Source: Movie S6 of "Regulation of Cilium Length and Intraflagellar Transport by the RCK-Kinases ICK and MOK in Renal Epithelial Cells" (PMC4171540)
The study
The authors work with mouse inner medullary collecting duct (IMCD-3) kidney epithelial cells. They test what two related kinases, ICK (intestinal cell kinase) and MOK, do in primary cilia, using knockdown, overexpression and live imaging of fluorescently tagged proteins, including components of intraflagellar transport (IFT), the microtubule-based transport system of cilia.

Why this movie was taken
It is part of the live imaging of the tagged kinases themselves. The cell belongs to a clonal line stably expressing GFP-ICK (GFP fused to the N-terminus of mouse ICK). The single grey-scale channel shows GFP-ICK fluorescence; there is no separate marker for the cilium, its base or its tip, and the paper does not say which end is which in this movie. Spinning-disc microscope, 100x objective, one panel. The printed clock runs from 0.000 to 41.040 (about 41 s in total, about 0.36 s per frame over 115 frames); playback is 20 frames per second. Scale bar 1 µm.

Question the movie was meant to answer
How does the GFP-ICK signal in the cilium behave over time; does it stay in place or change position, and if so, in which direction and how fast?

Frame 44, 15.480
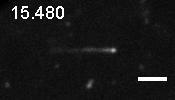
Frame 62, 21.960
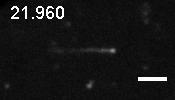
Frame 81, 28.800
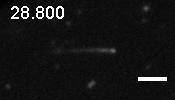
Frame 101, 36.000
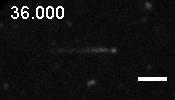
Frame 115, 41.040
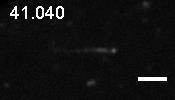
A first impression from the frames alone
GFP-ICK just short of the ciliary end outlasts the pool and separates from it. Seen: the pool starts as the dominant bright body with a weaker shoulder. By the end it is a small dim dot, with a band beside it of similar brightness and a dip between them from about 32 s. Earlier notes put the pool at about 40% and the band at about 85% of starting signal. Established: one fluorophore in one focal section should bleach at similar rates at both places. Inference: the band is resupplied or traps arriving kinase while the pool exchanges little, as if kinase were stopped at a subterminal site (train queue, change in axoneme structure, or binding partner) separate from the extreme end. A tilt that puts the two at different depths could mimic part of this.

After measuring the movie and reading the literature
Tagged kinase lingers just below cilium tip
In the one cilium filmed with the tagged kinase ICK, the bright end spot faded to about a third while the stretch just short of it kept most of its light, so kinase shifted toward that stretch; whether it is held there, and why, is untested.

No test of cause is possible: there is one GFP-ICK cilium, with no marker, z-stack, local bleach or kinase-dead movie. What follows is a description of that cilium (1 of 1).

The first reader's observation holds. The terminal spot, presumably the distal tip because Fig 5A labels that side so in what looks like the same recording, falls to about 0.37; the stretch 6-20 px from it keeps about 0.85. Band/tip ratio rises 2.44-fold (2.29-2.77), and a clear gap appears from about frame 91. The band never becomes brighter than the spot.

Against two puncta elsewhere in the cell, the band gains 1.6-1.8-fold, while the tip loses to 0.65-0.75 and the proximal shaft to 0.68-0.78; the cilium as a whole stays within about 7%. So kinase signal is redistributed toward the distal shaft without needing large net import. The tip loses more than those puncta; this could be net exit or slight tilt. Tip width does not change, which argues against simple defocus but does not exclude tilt.

Transport is visible: two of four windows show ordered movement to within 4 px of the tip (frames 26-46 and 97-111); one fades short of it and one is a stationary brightening. Band fluctuations precede those at the tip by about 6 frames in one analysis (p <0.001) but only marginally in a second (p 0.072), and upstream-to-band lags are not significant. This leans against a fixed stopping place and a non-exchanging pool, without excluding either.

Part of the late gap is unmasking as the bright spot dims, but the gap also falls after tip subtraction. Micrometre distances are uncertain: apparent width and speed suggest too short a scale bar, yet cilium length agrees with Fig 2F.

None of five other movies shows the full pattern. MOK has a faint relative band gain, but its tip gains on the shaft; KIF17, IFT43 and KIF3B show no gain; IFT20 is uninformative for the band but its tip also loses.

The paper reports two-way ICK movement with slower return and plots the band without comment; the pool is cropped from Fig 5A. Tip or distal ICK and its part in train turnaround are known. What remains is a measured difference in fading within one cilium, most likely ordinary IFT delivery during bleaching. Many cilia, z-stacks and local bleaching would decide.

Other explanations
1. Fixed subterminal stopping site separate from a little-exchanging pool, the first reader's idea (10%). For: zone stays favoured, frames 36-115; one stationary brightening at frames 60-78. Against: moving peak, 14 px spread, two transits to within 4 px of the tip, borderline forward lag into the tip.
2. Tilt or focus drift dimming the tip (20%, raised because the tip falls below both puncta). For: tip moves about 0.7-0.9 px sideways, up to 0.5 px relative to the band; tip x0.65-0.75 against puncta. Against: tip transverse width stays 3.9-4.1 px and longitudinal sigma does not grow; it cannot make the band exceed the puncta by x1.6-1.8.
3. Optical unmasking only (5%; true in part). Against: tip-subtracted gap falls and band beats bleaching.
4. Net import of fresh kinase (5%; may coexist). Against: whole cilium/puncta x0.93 and x1.07. Puncta may bleach differently from cilium.

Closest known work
Nearest: PMC4171540 (opened), the source: GFP-ICK moves both ways with IFT and Fig 5A plots the band unremarked. Left as new: only the measured unequal fading of pool and distal shaft in this one cilium.
PMC3555793 (opened): MAK/MRK(ICK)/MOK along cilia and at the distal tip; no subterminal zone.
PMC11412320 (opened, passages): Ick/Mak at tips in cultured cells and in the distal region of photoreceptor axonemes; localisation by immunostaining; no fading measurement in passages read.
PMC12237634 (opened, passages): review; CILK1/MAK promote train disassembly at turnaround; cites Mul 2025 on C. elegans DYF-5, not found or opened.
PMC5662288 (opened, passages): Chlamydomonas trains accumulate at the tip, rarely reverse before it, do not slow near it; differs if slowing here is real.
PMC5451262 (opened, passages): IFT88-YFP FRAP in IMCD3 concerning the base.
PMC4284812 (opened, passages): IFT components at distal tips of olfactory cilia; no ICK in passages read.
PMC8500422 (search abstract only): ICK regulates turnaround/retrograde traffic.

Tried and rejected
Wrong rows in a check, redone in a check. Automatic ridge tracking failed on the early track; replaced by peak-time per position. Autocorrelation has a stationary peak (0.19) slightly above the moving one (0.18). Lag tests: upstream-to-band never significant; band-to-tip p <0.001 in a check but 0.072 in a check, no correction for multiple tests; the other five movies show no band-to-tip lag (p 0.47-1.0). Tip fading "like bleaching" was withdrawn after a check. "Scale bar is wrong" was weakened after Fig 2F. Saturation, repeated frames and tip broadening not found. FRAP and DYF-5 searches found no direct precedent.

